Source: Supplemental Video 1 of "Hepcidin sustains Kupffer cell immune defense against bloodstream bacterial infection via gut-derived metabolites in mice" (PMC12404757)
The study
The authors ask whether hepcidin, a hormone made mainly by hepatocytes that controls iron levels in the body, affects how the mouse liver deals with bacteria in the bloodstream. They compare hepcidin-1 knockout (Hamp1-/-) mice with wild-type (WT) mice, using intravital confocal microscopy.

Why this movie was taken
It is part of the first comparison of the two genotypes. Mice were infected intravenously with E. coli carrying GFP (bright green), and the liver microcirculation was filmed in the living animal. Two panels side by side: Hamp1-/- on the left, WT on the right. Only a green channel is shown; the dimmer green of the tissue is not explained in the text, and no immune cell marker is shown. The printed clock runs from 00:00:00 to 00:25:39; its units are not stated, but read as h:min:s this is about 25.7 min. Its zero relative to the injection is not stated. There is no scale bar in the frames.

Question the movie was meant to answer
What happens over time to bacteria arriving in the liver from the blood, and does it differ between the two genotypes?

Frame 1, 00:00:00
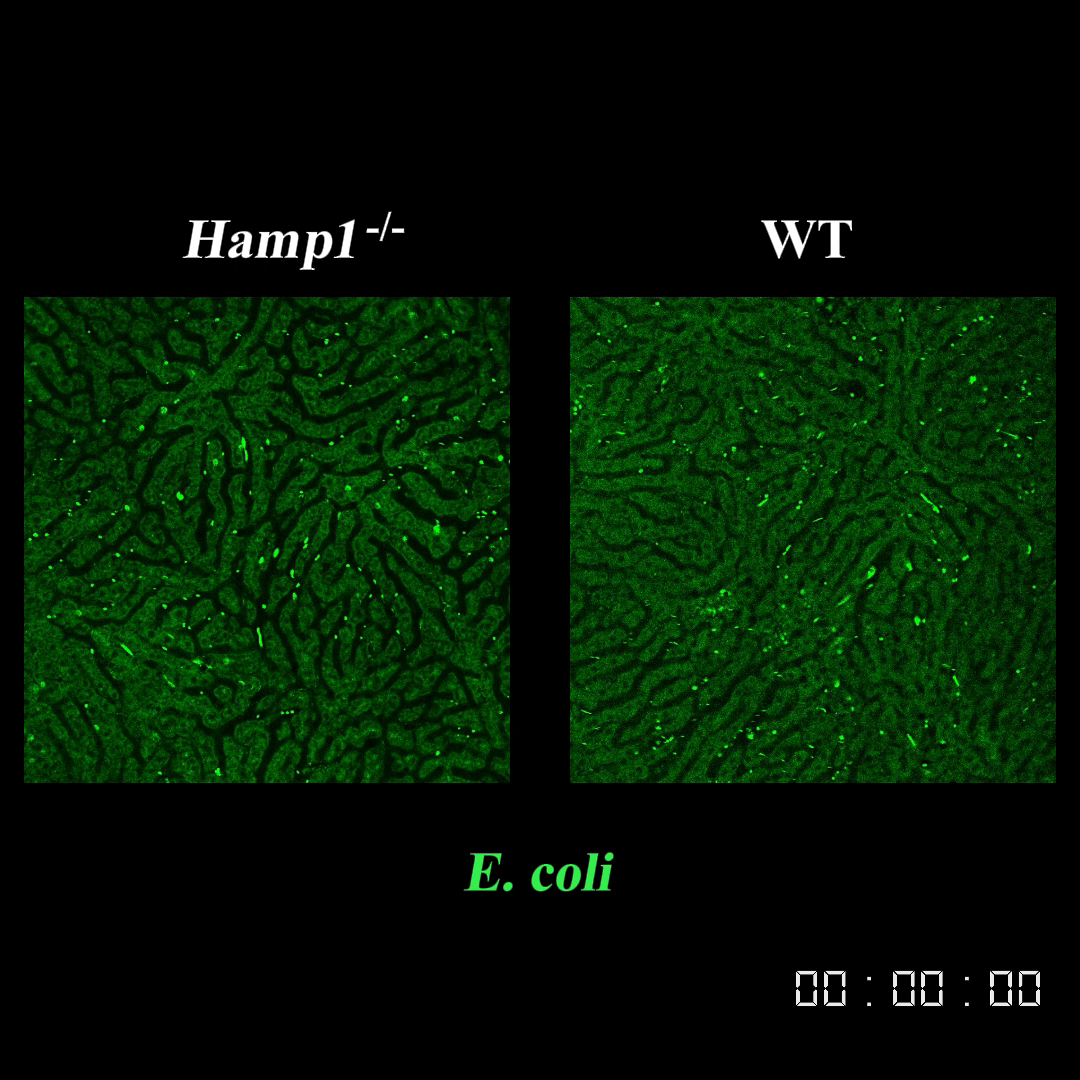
Blood from the portal vein and hepatic artery percolates through the liver's sinusoids, seen here as dark channels between plates of hepatocytes, whose dim glow is probably autofluorescence. In healthy liver, Kupffer cells, the macrophages resident in these channels, are known to seize passing bacteria, partly through complement receptors such as CRIg, and then engulf and kill them. Hepatocytes secrete hepcidin, which makes cells degrade the iron exporter ferroportin. Without it, plasma and hepatocyte iron rise while macrophages tend to lose iron, so either bacterial growth or macrophage function could change. The movie tests whether that alters capture or clearance.

E. coli have already reached the sinusoids of both mice, as scattered GFP-bright spots in or beside the channels, so the clock's zero falls after their arrival. Larger bright bodies are too big for single bacteria and are probably several held together, perhaps in or on Kupffer cells, though no marker shows this. Streaks approaching a hepatocyte plate's width in length could be bacteria carried along during the scan, or rows lodged along a wall; thin ones seem commoner in the WT. One frame cannot separate captured from flowing bacteria, and both livers carry a broadly similar, dispersed load, so no genotype difference in handling can be claimed yet.

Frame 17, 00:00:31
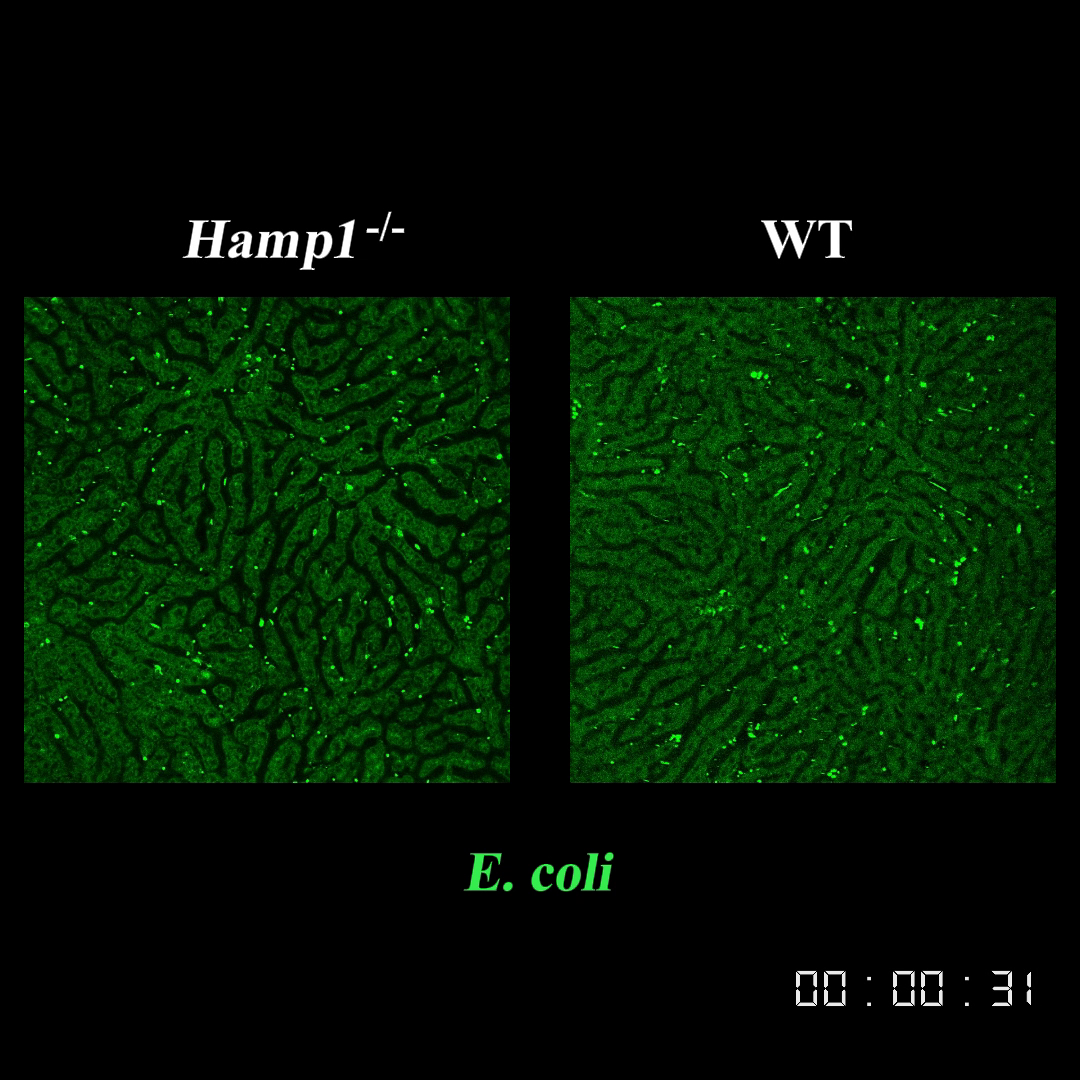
E. coli are still circulating through both livers while a minority has begun to stay put. The long streaks lie along sinusoids and are gone within seconds, including one in the Hamp1-/- liver that spans much of a channel at 7 s and is absent by 15 s. This favours bacteria or small clumps carried by blood during the scan over rows lodged along a wall, the alternative left open earlier. Most small spots also change position, so perfusion continues in both mice.

A few bright bodies hold their place: one small group in the Hamp1-/- liver, and several in the WT, where more compact groups are evident by 31 s. Kupffer cells are probably retaining these, since bacterial division is too slow to build clusters in half a minute, but sticking to endothelium or clumping cannot be excluded. Staying put shows arrest, not engulfment or killing. Bacteria that hold still already cover nearly three times as much area in the WT field, a hint of more capture, but half a minute in one field per mouse is too little to call a genotype difference.

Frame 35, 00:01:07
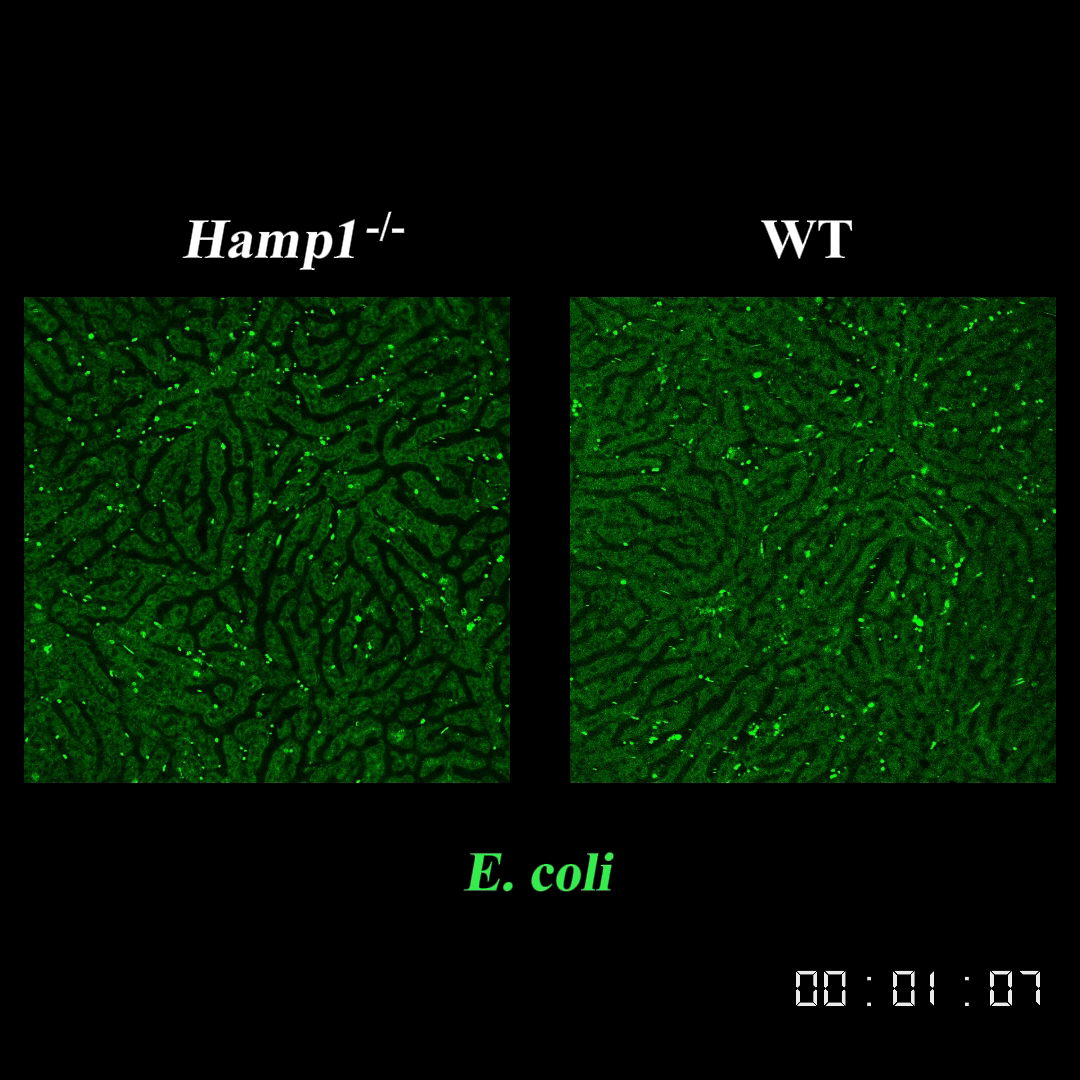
E. coli are still being delivered through the sinusoids of both livers, but retention is building more visibly in the WT. Long streaks aligned with the channels, most striking in the WT around 48 to 63 s, are gone or replaced by 67 s, so blood is still carrying bacteria. Their identical look at 55 and 63 s is probably a repeated image, not arrest.

In the WT, several bright bodies seen at 31 s remain in place and one group has gained neighbours. Repeated capture at the same sites is probably responsible, as expected if Kupffer cells hold bacteria against flow, though sticking to endothelium or slow local flow could look similar. In the Hamp1-/- liver most spots are small, dispersed and relocated, with few stable candidates.

This strengthens the earlier hint of poorer early retention without hepcidin, but one field per genotype, possibly at different depths, cannot establish it. Bacteria have not visibly been cleared in either liver, and killing cannot be judged yet.

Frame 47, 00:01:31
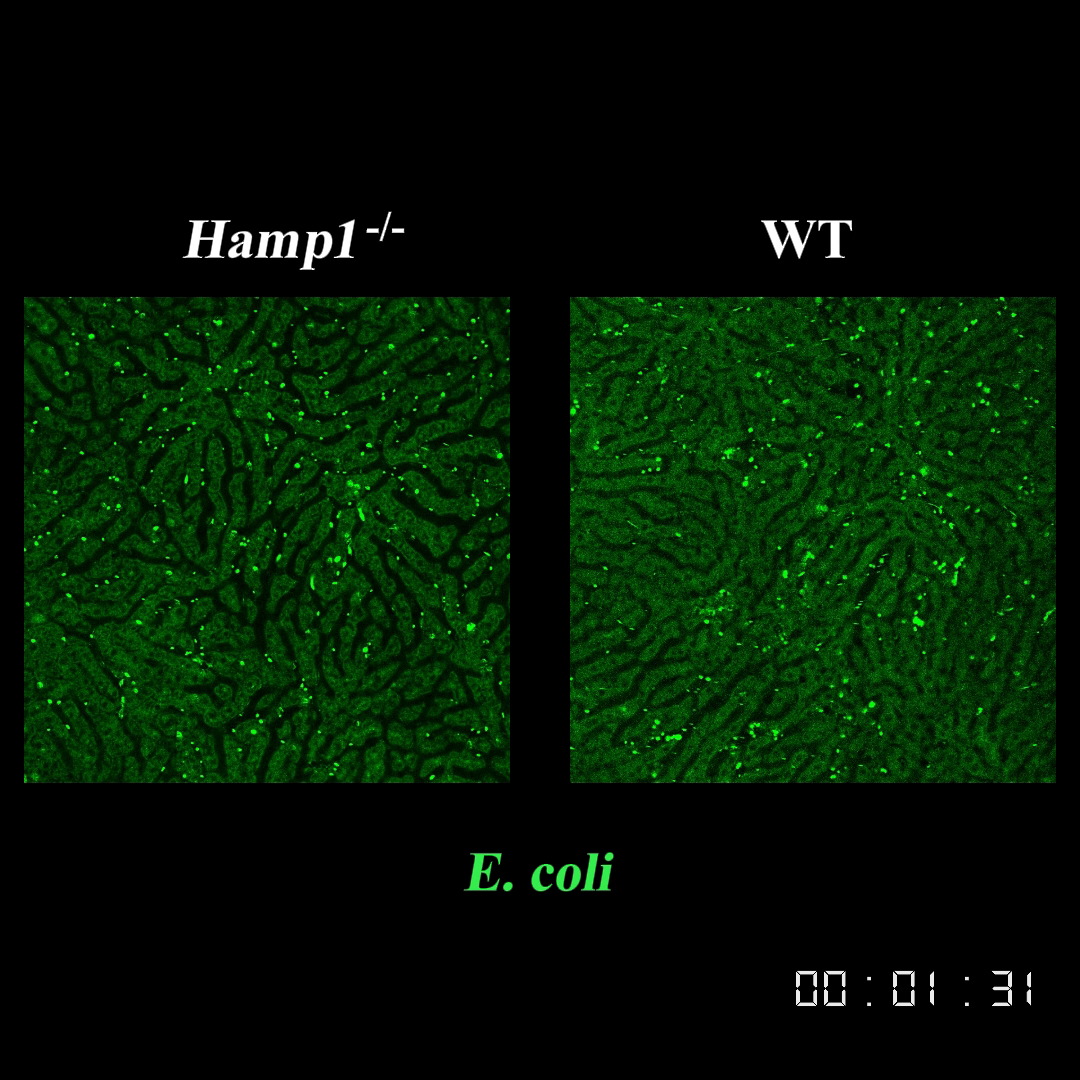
Blood is still bringing E. coli through both livers, while the WT keeps adding to what it already holds. In the WT, groups seen at 67 s keep their places to 91 s, one becoming more compact, and a further group near mid-field is present at 84 s and still there at 91 s. Long streaks along the sinusoids at 75 to 79 s, in both mice but longest in the WT, are gone by 84 s, so these bacteria were passing through. Held groups beside moving bacteria argue against a general stop in flow, and favour local capture, probably by Kupffer cells.

In the Hamp1-/- liver, one bright group persists but most spots are still dispersed and shifting. By 91 s a string of bright bodies appears where several sinusoids converge, absent at 84 s. Growth cannot explain this; bacteria probably arrived together, and whether they are held or merely passing is undecided. The hint of weaker retention without hepcidin stands but is not strengthened, and killing is still not visible.

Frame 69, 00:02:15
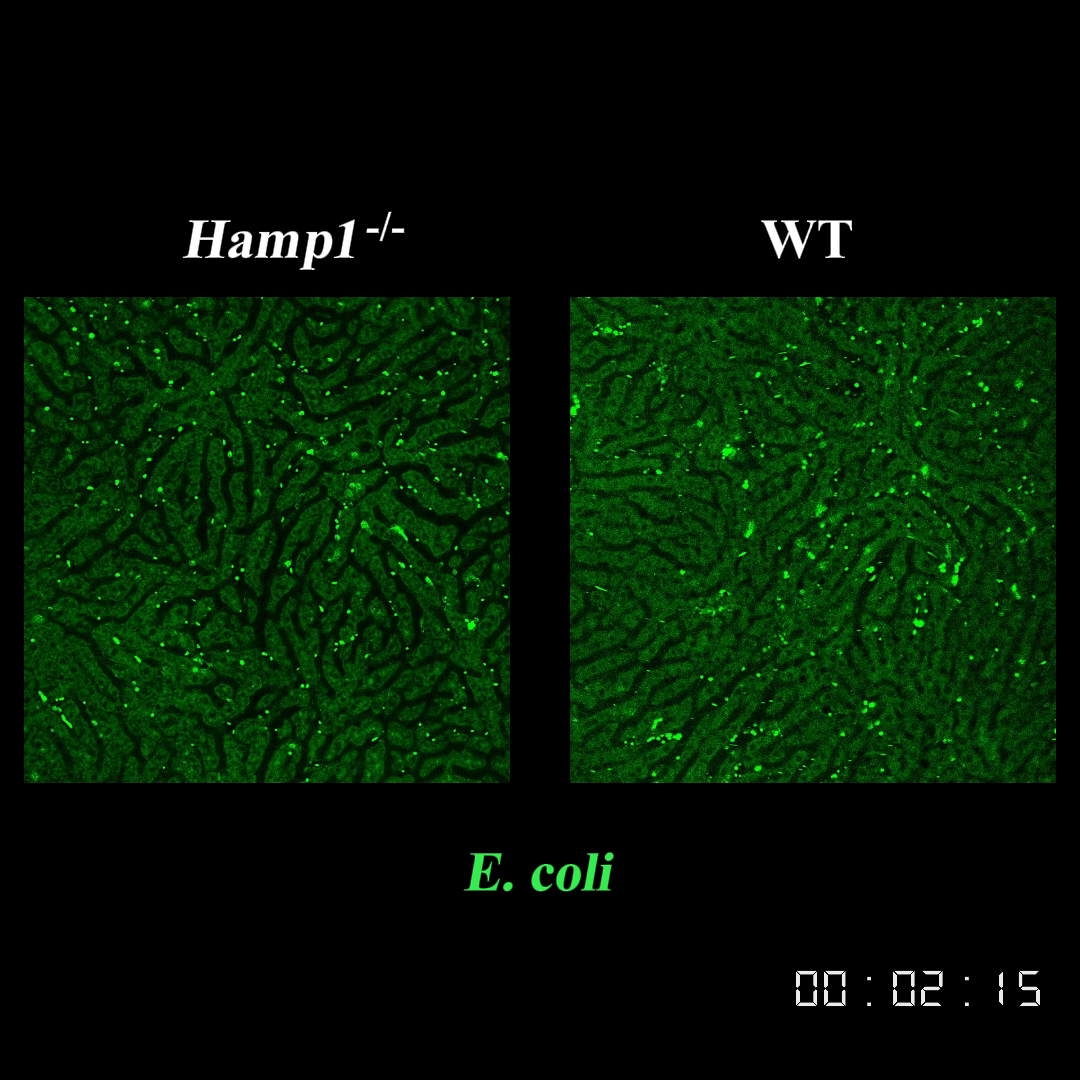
The WT liver is consolidating bacteria at fixed sites, while the Hamp1-/- liver holds them in smaller amounts amid many moving ones. In the WT, several groups keep their places from 91 to 135 s, and one in the left half becomes brighter and more compact. Kupffer cells are probably gathering successive arrivals at these sites, since blood still delivers E. coli and 44 s is too short for growth. Tighter packing could reflect bacteria being drawn together during uptake, but nothing here shows internalization.

Not every stop lasts: most of the mid-field WT group seen at 84 to 91 s is gone, so I counted it as captured too soon. In the Hamp1-/- liver, the long bodies that strung along the channel at 91 s have left by 99 s and were in transit, but a small group just beside the convergence stays bright to about 108 s before thinning. Other bacteria hold their places singly, so retention is not abolished; it covers less than half the area seen in the WT. Elongated bodies newly present at 135 s cannot yet be judged. Weaker retention without hepcidin gains modest support, but neither liver shows clear killing.

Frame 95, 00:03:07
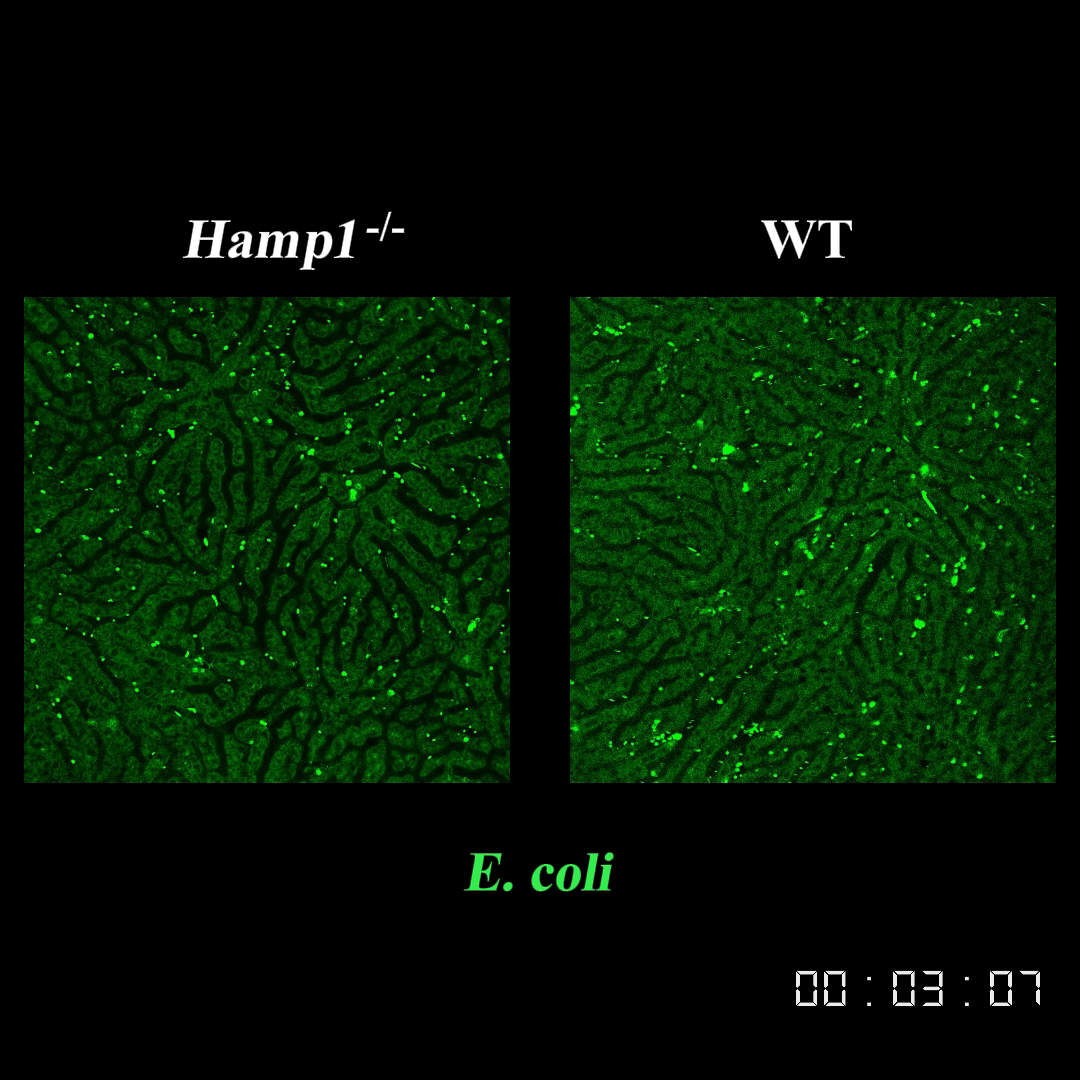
The WT liver is holding its captured E. coli through continued flow, while the Hamp1-/- liver still mostly passes bacteria along. In the WT, groups in several separate sinusoids keep their places from 135 to 187 s, and the one near the converging channels looks brighter. Lasting attachment at scattered sites fits bacteria bound by Kupffer cells, which in other studies hold bacteria against shear, but endothelial adhesion could look the same. Some WT aggregates seen at 135 s have left, so arrest is still reversible at some sites.

In the Hamp1-/- liver, the elongated bodies left undecided at 135 s were mostly transient: the one near the converging sinusoids is gone by 151 s, and a long lower-left streak at 151 s is gone by 159 s. Yet a few small groups and single spots stay, and bacteria at the convergence look brighter at 187 s. Capture without hepcidin therefore seems sparser, not absent. Steady GFP in held groups gives no sign of killing yet.

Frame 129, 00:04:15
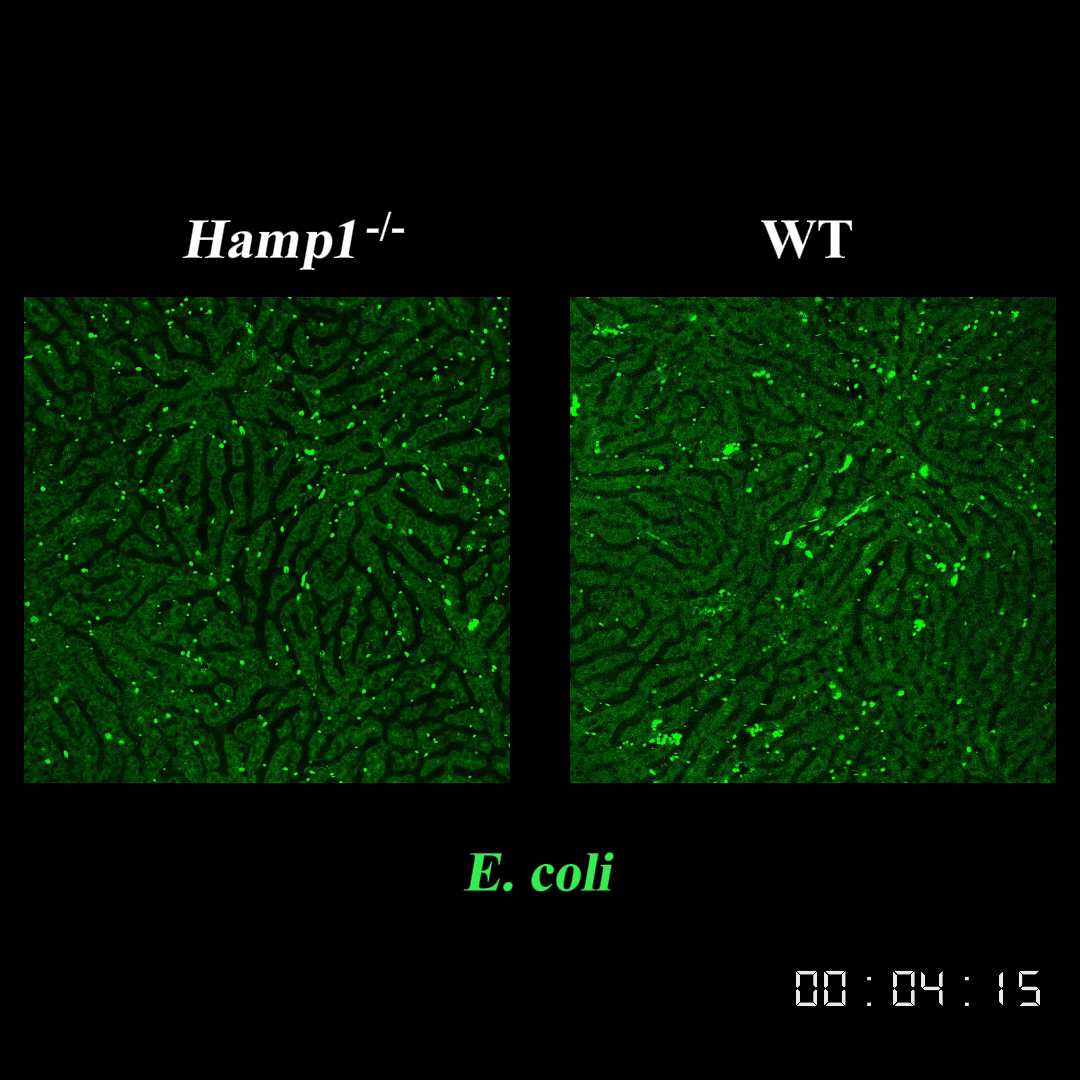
The WT liver goes on adding to its captured E. coli while blood delivers more, and the Hamp1-/- liver loses one of its few larger collections. In the WT, groups in separate sinusoids hold from 187 to 255 s, and the densely packed lower-left one gains about a quarter in area. Bacteria held for several minutes under flow, with more joining them, fit firm binding, probably by Kupffer cells. The long bodies near mid-field at 255 s are new, so they are probably bacteria or clumps in transit and I do not count them as captured.

In the Hamp1-/- liver, the bacteria beside the convergence, which I noted as brightening, fade from about 207 s, return briefly around 228 to 236 s, and are only scattered spots by 255 s. Patchy, stepwise change suggests detachment and new arrest, though drift out of focus or loss of GFP could contribute. The compact group near the right edge persists and a small lower-left cluster largely remains, so some capture sites work without hepcidin. Weak retention, rather than absent capture, remains the better reading; killing is still unproven in either liver.

